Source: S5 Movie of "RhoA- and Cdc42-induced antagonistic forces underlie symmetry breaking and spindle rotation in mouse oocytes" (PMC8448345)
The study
The authors collect metaphase II-arrested mouse oocytes, trigger the second meiotic division without sperm by brief ethanol treatment, and image them live to study how the spindle is positioned and oriented.

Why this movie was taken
It illustrates the automated 3D segmentation and tracking used for measurements. Three activated oocytes in different orientations are shown side by side, labelled side view, frontal view and top view. Top row: maximum projections of 20 confocal planes (3.2 µm apart, 20× objective, 37°C) of the DNA marker H2B-mCherry, shown in yellow; its fainter cytoplasmic signal gives the cell outline. Overlays: c1 and c2, the tracked DNA clusters; mid, the point midway between them; ctr, the oocyte centroid. Bottom row: 3D reconstructions of the same oocytes, grey coding Z-depth (0-60 µm), DNA in yellow, with a diagram of the angle c2-mid-ctr in degrees. No inhibitor is mentioned. One frame every 2 min; printed clock 0 to 78 min. No scale bar is visible. What time 0 refers to is not stated.

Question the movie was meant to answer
Can the DNA be followed in 3D whatever the oocyte's orientation, and how do its position and the measured angle change over time?

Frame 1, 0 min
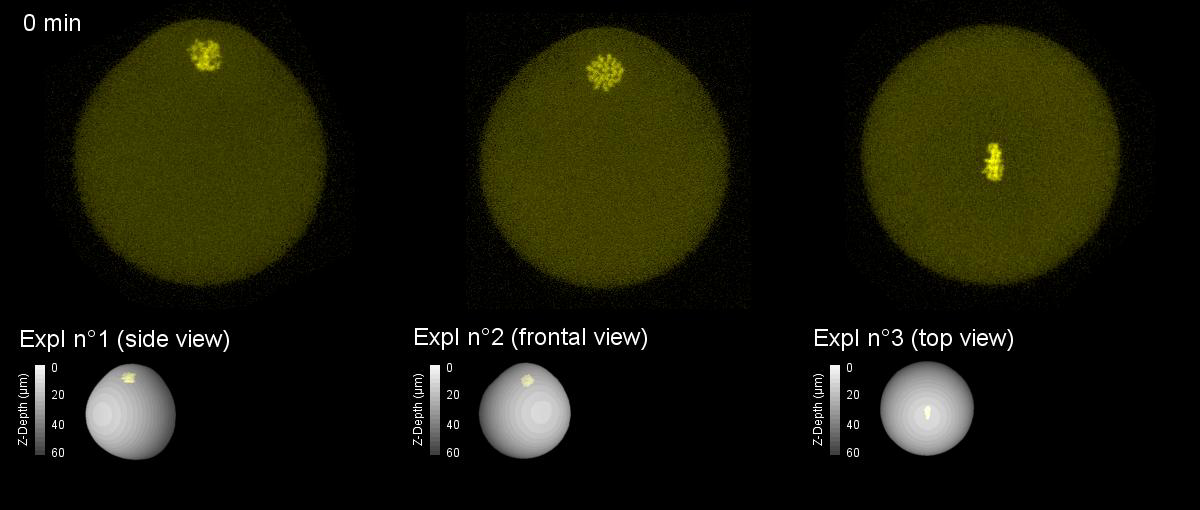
These are mouse eggs held at metaphase of meiosis II, with chromosomes on a spindle just beneath the cortex. In this arrest, known from other work, Emi2 restrains the APC/C, keeping cyclin B high and sister chromatids joined. Ethanol triggers a calcium rise, which leads to Emi2 loss [PMC1794241], so separase can split the chromatids. The spindle usually lies parallel to the cortex and must turn so that one chromatid set leaves in a small second polar body while the egg keeps nearly all its cytoplasm. Chromatin also signals to the overlying cortex through Ran-GTP, building an actin cap [PMC3690527]. The movie will follow both DNA sets in 3D and measure that turn as the angle c2-mid-ctr.

At 0 min each oocyte still holds one H2B-mCherry cluster, and no c1, c2 or angle is drawn, so anaphase separation is not yet visible. The second oocyte shows its plate nearly face-on, as a rosette of separate chromosomes, so its spindle probably points along our line of sight. The third shows its plate edge-on, as a bar over the cell's centre: we look down through the overlying cortex onto the flank of a spindle lying across the view. The first is probably seen obliquely. In the first two, the DNA sits off-centre beneath a tapered bulge, showing the egg's polarity. The spindle and actin are unlabelled, so spindle orientation is inferred from the plates.

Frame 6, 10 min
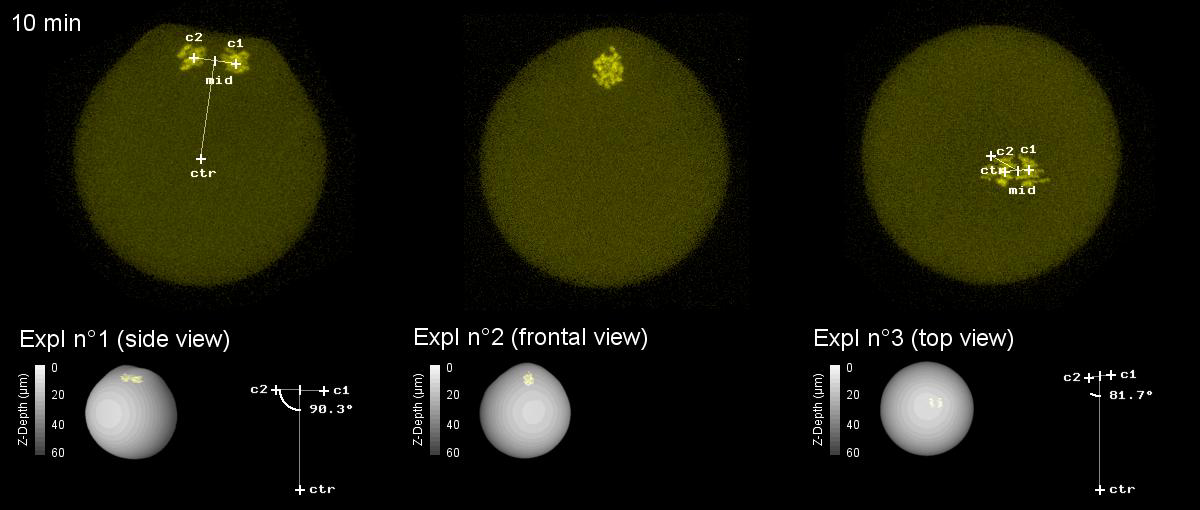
The eggs have left metaphase arrest, and anaphase II begins asynchronously. In oocyte 1 the chromatids form two resolvable sets by 4 min and keep moving apart. In oocyte 3 the plate frays first, with H2B-mCherry-labelled threads stretching along the spindle axis, and becomes two trackable sets only at 10 min. This fits separase cutting cohesin before spindle forces pull the sisters apart. In oocyte 2 the rosette blurs and lengthens slightly; its sets may be separating along the line of sight, but none is resolved.

Separation starts roughly parallel to the cortex. Oocyte 1's axis already drifts one way, falling at every reading from 99.0° to 90.3°: c2 begins slightly farther from the egg's centre than c1, and that lead shrinks almost to nothing. Whether this is early turning or the levelling of a chance tilt is not yet clear. Oocyte 3 has a single reading, 81.7°, from barely parted sets.

In oocyte 1 the cortex bulges above both sets and flattens between them. In other ethanol-activated eggs, Ran-GTP from each set builds its own actin-rich, Cdc42-active protrusion [PMC3690527]; contractility over the spindle midzone may restrain the middle here, though neither is labelled.

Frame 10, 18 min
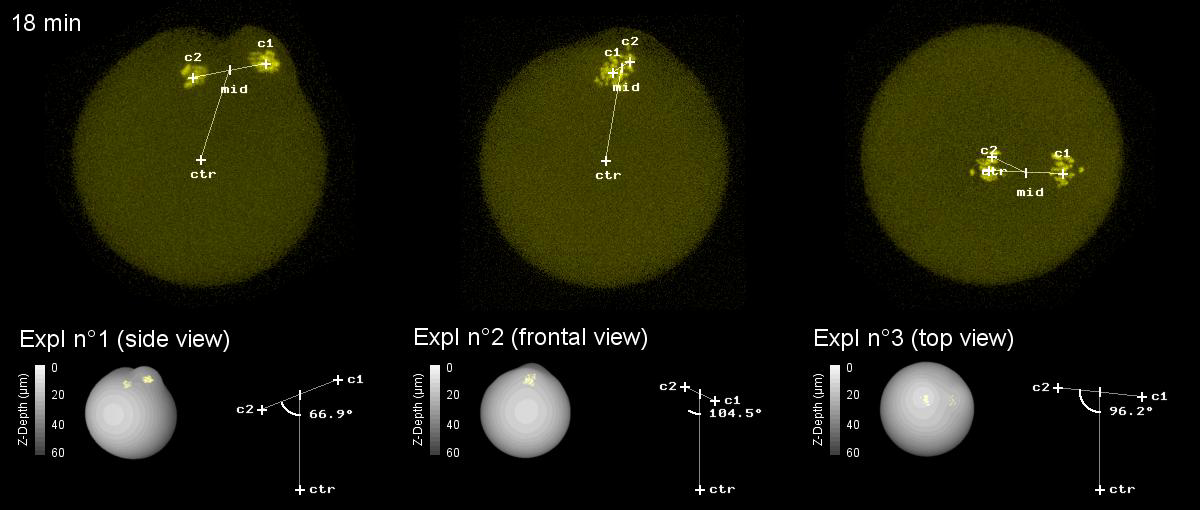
Oocyte 1 has broken its left-right symmetry and its DNA axis is turning while anaphase continues. The angle falls at every reading, from 90.3° to 66.9° (about 3° per minute), as c1 moves outward into a growing cortical bulge and c2 sinks inward. A cleft deepens between them, so c1 is the likely candidate for the polar body. In other activated eggs, a one-sided furrow over the spindle midzone and protrusion of the actin cap accompany rotation, and blocking myosin II prevents it [PMC3179692]. Probably the same push and pull act here, with a small initial imbalance growing; neither force is labelled.

Oocyte 3 separates its chromatids just as far without turning. The gap grows three- to fourfold, fastest early and then slowing, yet the angle stays at 93-96° after 12 min. Separation alone therefore does not produce rotation. The egg is not idle, though: the point midway between the sets sinks by about a seventh of its distance to the centre, as if the middle of the spindle were being pressed inward evenly. Its earlier 81.7° probably reflected barely parted clusters.

Oocyte 2's DNA lengthens and is resolved as two sets only at 18 min, with c2 farther from the egg's centre (104.5°), a first reading that is still uncertain.

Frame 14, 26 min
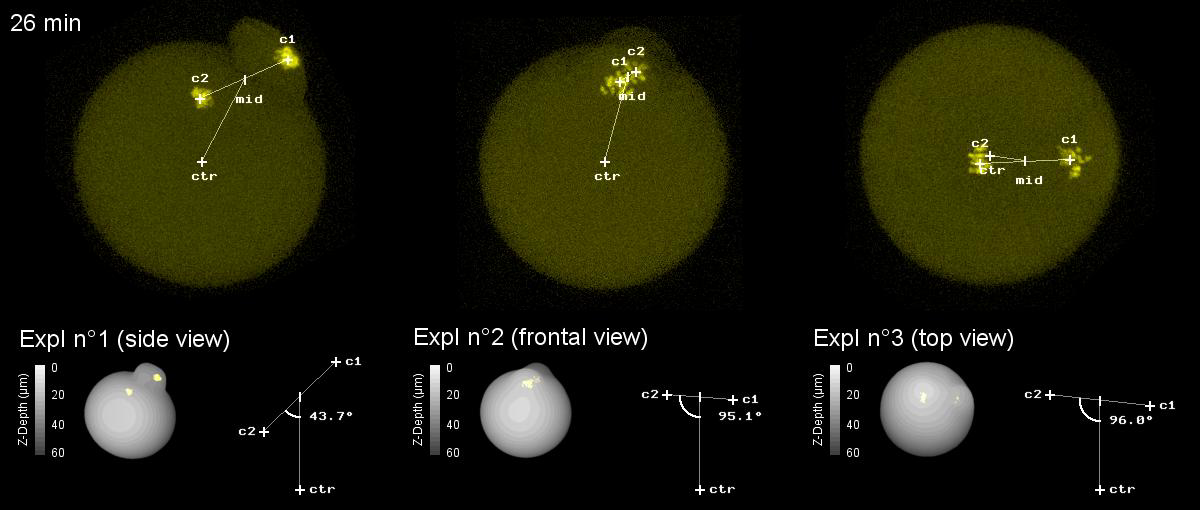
Oocyte 1 is now sorting its chromatids into unequal compartments. Its angle falls steadily from 66.9° to 43.7°, still about 3° per minute, as c1 moves into a bud with a narrowing base and c2 sinks deeper. In this side view, roughly 14° of the fall is tilt of the DNA axis; the rest comes from the midpoint shifting around the egg. The sets also keep separating, so spindle elongation probably accompanies rotation. Membrane now folds in on both sides of the bud, consistent with an early actomyosin furrow, though closure is not shown.

Oocyte 2's sets part mainly along our line of sight, while a rounded dome grows over them. Its angle drops from 104.5° to 95.1°: either the early lean was an artefact of barely resolved clusters, or rotation is starting with c1 outward.

Oocyte 3 stays at 96° although its sets move further apart and c1 nears the visible edge. Rotation onset therefore varies between eggs, probably awaiting a cortical imbalance.

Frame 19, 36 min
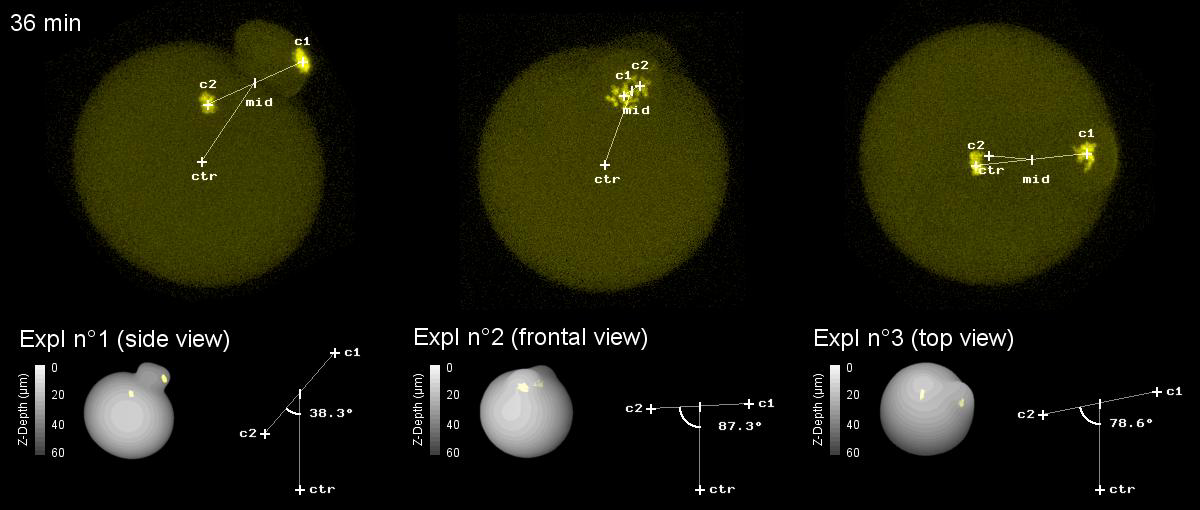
Rotation has now begun in oocyte 3, and it begins before the chromatids have finished separating. Its angle falls at every reading from 96.0° to 78.6° as c1 nears the edge and a bulge forms around it, while the sets still part by roughly another sixth. The earlier hold near 96° was therefore a pause in turning, not in anaphase. Turning and bulging appear nearly together, fitting coupled cortical protrusion and spindle rotation, though not showing which leads.

Oocyte 2 drifts more slowly, from 95.1° to 87.3°, while its dome shifts to one side of the DNA. Its sets part by almost half as much again, nearly all along our line of sight, and their midpoint sinks inward. Its steady passage through 90° favours slow rotation over tracking error, but the projection hides which set will enter the dome.

Oocyte 1 is finishing its turn. Its angle slows to 33.6° at 34 min, then rebounds to 38.3° as c2 moves slightly back outward, perhaps an elastic relaxation. The bud's base stays narrow, but closure is still not shown. Its c1 chromatids gather into a bright, compact bar against the bud's outer cortex, and oocyte 3's sets also tighten, suggesting late-anaphase clustering.

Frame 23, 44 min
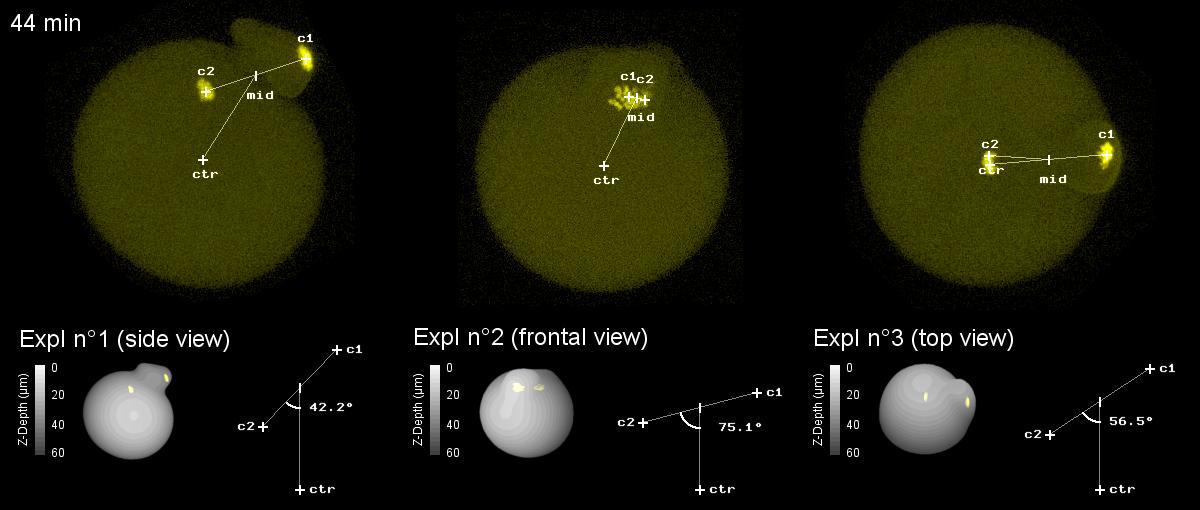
Rotation is now under way in oocytes 2 and 3. Oocyte 3's angle falls from 78.6° to 56.5°, nearly 3° per minute, close to oocyte 1's earlier pace, and slows in the last step. The late start with a similar pace suggests delayed triggering rather than weaker force, although no force is measured. Its sets have now almost stopped parting. The c1 set tightens from ragged clumps into a bar as the bulge around it gains a clear boundary, consistent with a deepening furrow. Part of the fall reflects the midpoint moving sideways with the bulge.

Oocyte 2 accelerates, barely changing at first, then losing about 2° per minute to reach 75.1°, with c1 now the outer set and so the likely polar-body set. Its sets still part along our line of sight, by about a fifth, so here elongation and rotation overlap. Such acceleration fits a self-reinforcing cortical imbalance, though none of the force generators is labelled.

Oocyte 1 settles near 42°. Its sets stay equally far apart while c2 drifts back toward the cortex, so its rebound is a tilt of the DNA axis rather than spindle shortening. The bud flattens and spreads along the egg, perhaps relaxing or confined by the zona pellucida; closure remains unproven.

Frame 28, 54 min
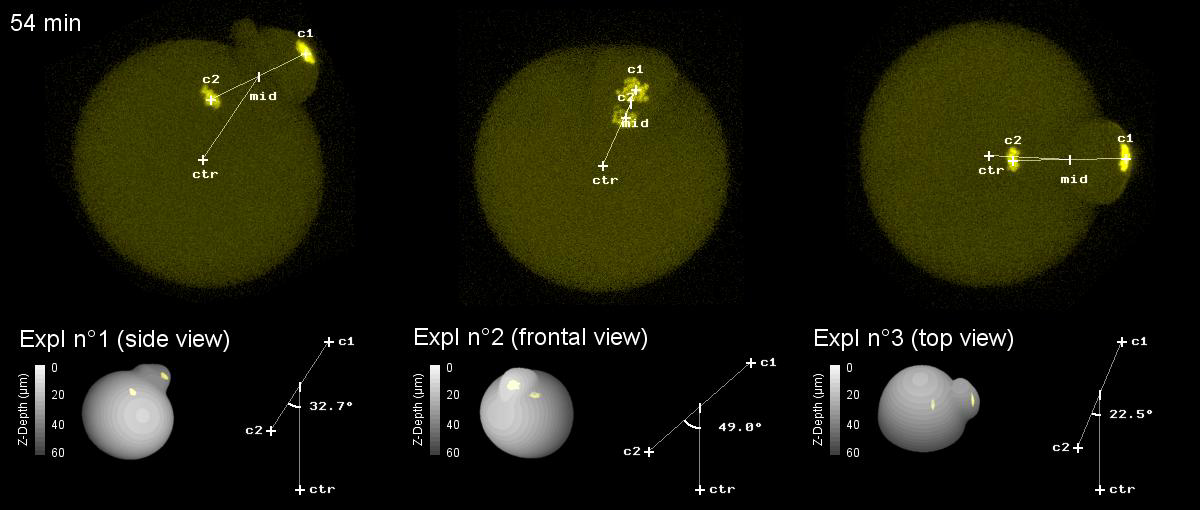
The three eggs are now turning at once. Oocyte 3 is fastest, falling from 56.5° to 22.5° (over 3° per minute, slower in the last step). Its sets stay nearly equally far apart, so rotation continues without spindle elongation. The turn has two parts of similar size: the whole DNA pair shifts around the egg with the growing bud, whose base narrows, and its axis tilts so that c1 moves outward while c2 goes deeper. The c1 set becomes a compact bar against the bud's outer edge.

Oocyte 2 reaches 49.0° at a fairly steady 2.6° per minute. Its sets separate in projection, c1 under the dome and c2 deeper, supporting c1 as the polar-body set. Unlike the other two, its sets are still parting in 3D, by about a seventh.

Oocyte 1's plateau near 42° was only a pause: its angle falls to 32.7°, mostly by tilting of the DNA axis as c2 moves inward. The bud's side lobe withdraws to a small knob and the bud rounds up, probably through cortical tension pulling it in. Furrow tightening may align the spindle midzone with the neck, but closure is still not shown.

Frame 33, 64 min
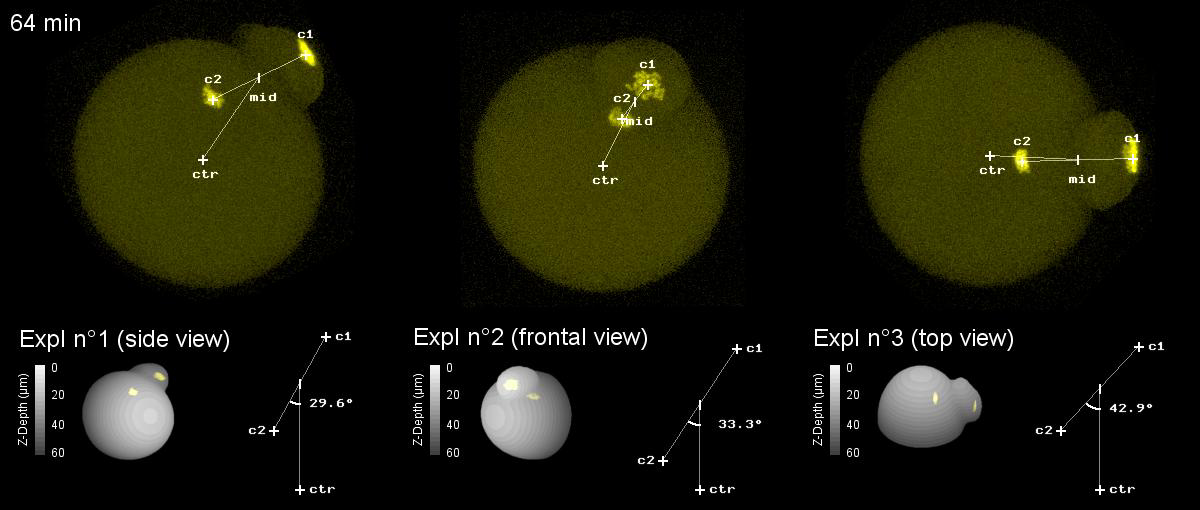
Rotation is ending differently in each egg, and alignment is not one-way. Oocyte 3 reverses: its angle climbs at every reading, from 22.5° to 42.9°, while its sets stay equally far apart. In the flat projection ctr, c2 and c1 remain nearly in line, so the change is mostly a tilt in depth about a nearly steady midpoint. The egg's set, c2, moves back out, its distance from the centre growing by about half, while c1 keeps its distance but slips around the egg with the bud. Oocyte 1's earlier rebound also had c2 returning outward. The bud is now more sharply notched at its base, so a tightening furrow does not simply align the spindle with the neck. In the bud, c1 spreads into a longer bar along the outer cortex.

Oocyte 2 turns from 49.0° to 33.3° and slows in the last step. Its dome becomes a rounded bud enclosing c1, whose chromatids still show as a face-on rosette, while c2 stays in the egg and compacts. Its sets stop parting at about 56-58 min.

Oocyte 1 holds near 30° as its side knob merges into the bud's shoulder, so its geometry is settling. With no membrane or midbody marker, closure of any bud remains unproven.

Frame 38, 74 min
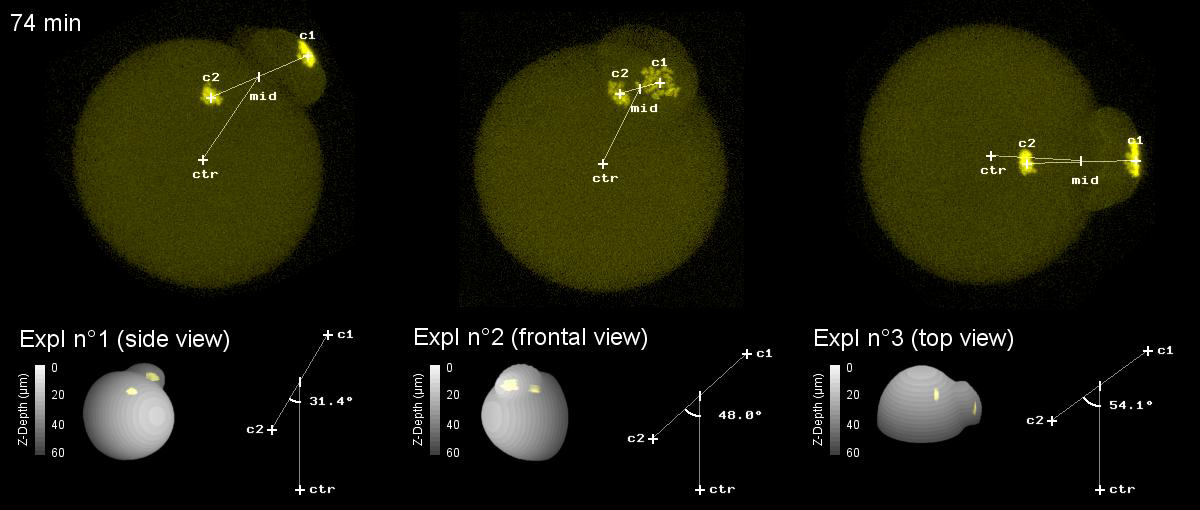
The egg does not lock the turned DNA axis in place. Oocyte 2 now swings back as well, its angle rising from 33.3° to 48.0°, slowly at first, fastest around 70 min, then easing. The egg's set, c2, accounts for most of this: it moves outward until it lies almost beside c1 in the frontal view, while c1 shifts less and stays within the bud. The midpoint keeps nearly the same bearing from the egg's centre, so this is a tilt of the DNA axis. Its sets also draw slightly closer together, so some spindle shortening or bending may accompany the swing.

Every rebound so far has shared this feature: c2 returns outward while c1 stays at the bud's far side. Probably inward push on c2 relaxes, or cortical attraction and actin-driven flow draw its chromatin back toward the cortex; neither is labelled.

Oocyte 3 continues to 54.1° in the same way, mostly through tilt in depth, but more slowly after the first step. Oocyte 1 holds at 30-31°. Each c1 remains in its bud, so chromatid sorting survives the back-rotation; closure is still unshown.

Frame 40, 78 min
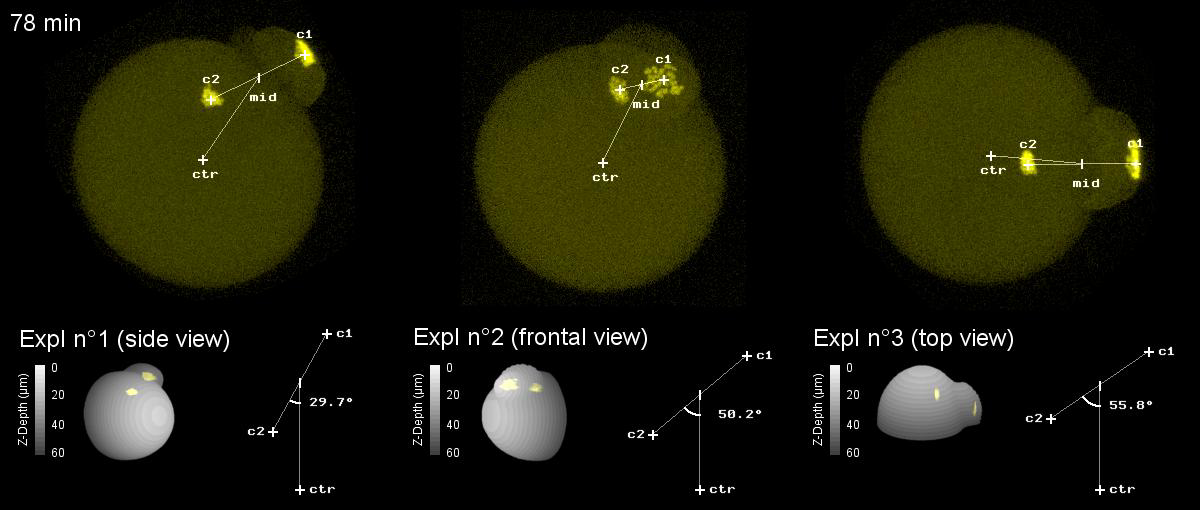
The three eggs are settling into a late, sorted state rather than starting another turn. The back-rotations fade: oocyte 2 creeps from 48.0° to 50.2° and oocyte 3 from 54.1° to 55.8°, each with a smaller second step, while oocyte 1 eases from 31.4° to 29.7°. In oocytes 1 and 3 the chromatid sets keep nearly the same spacing, so cortical and spindle forces may be close to balance. In oocyte 2 they still draw together by a few percent, so its spindle is probably shortening or bending rather than elongating.

Each c1 stays in its bud and each c2 in the egg, so sorting does not require the DNA axis to end up perpendicular to the cortex. In oocyte 2, c1 still shows separate chromatids face-on while c2 is compact, perhaps because c1 lies flat against the bud's cortex. No set has swollen into a pronucleus; in other work ethanol-activated eggs were examined for pronuclei at about 5 h [PMC3690527]. Abscission remains unproven.

Across all three orientations, tracking in 3D recovers the same sequence: sets separate at roughly 80-105°, turn at different times, then partly swing back in amounts that differ between eggs.

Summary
An activated mouse egg parts its sister chromatids on a spindle lying along the cortex, then must turn that axis so one set leaves in a small polar body. At 0 min each egg holds one H2B-mCherry cluster. Two sets become trackable at 4 min in oocyte 1, 10 min in oocyte 3 and 18 min in oocyte 2, with first angles of 82-105°. Oocyte 1 turns almost at once, reaching 66.9° at 18 min. Oocyte 3 stays near 96° until 26 min, its sets still parting and sinking inward, and oocyte 2 turns mainly after about 36 min. As c1 moves outward, a bud grows around it and c2 stays in the egg. Angles reach about 30°, 33° and 22.5°. Oocytes 2 and 3 then swing back to 50.2° and 55.8° by 78 min as c2 returns outward, while oocyte 1, after a smaller rebound at 34-40 min, ends at 29.7°. Chromatin-induced actin protrusion and contraction between the sets probably drive the turn, as in other activated eggs [PMC3690527, PMC3179692], but neither is labelled. Abscission is not shown.

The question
Mostly yes for tracking, partly for the measurement. Both DNA sets are followed in all three orientations once they resolve. Oocyte 2 shows why depth matters: at 44 min its sets nearly overlap in projection, where they lie only about a seventh of their 3D spacing apart, yet the tracking separates them and gives 75.1°. Frames at 18, 44, 64 and 78 min show c1 moving outward into a bud and angles falling from near 90°, then partly rising in two eggs. Accuracy is less certain. Early readings from barely parted clusters are unreliable, no manual check is shown, and the roughly 60 µm stack may miss part of the egg: as the reconstruction's viewpoint turns, oocyte 3 shows a flat base. This could bias ctr.

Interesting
1. *Separation and turning are separable, and the first lead does not pick the winner.* Oocyte 3 holds near 96° while its sets keep parting and their midpoint sinks toward the centre. In oocytes 1 and 3, and less surely in 2, the set that ends in the bud first lay slightly nearer the egg's centre. Rotation may await a cortical imbalance after even inward pressing. Confidence: fairly high for the pause, low for the cause and for the lead (three eggs, small offsets). Test: image actin and active RhoA, then locally inhibit or activate RhoA over one set.

2. *The axis swings back after turning.* Oocytes 2 and 3 regain about 17° and 33° while c1 stays in the bud. In both, c2 moves back outward while c1's distance from the centre hardly changes, so bud leaning alone is not enough; oocyte 2's sets also draw about a tenth closer after 56 min. Inward push may relax, or the cortex may attract c2 again. Confidence: moderate, since centroid or depth error could contribute. Test: label membrane and microtubules, image the whole egg in depth, and cut the midzone by laser.

3. *The sister sets take different shapes.* By 64-78 min c1 is spread against the bud's outer cortex (a long bar in oocyte 3, a face-on rosette in oocyte 2, a shorter bar in oocyte 1), while c2 is more compact. The difference is clear in oocytes 2 and 3 and slight in oocyte 1. Cortical attachment or pressing might spread c1. Confidence: moderate for the shape, as viewing angle differs, and low for the cause. Test: high-resolution 3D imaging with acute actin depolymerisation after bud formation.

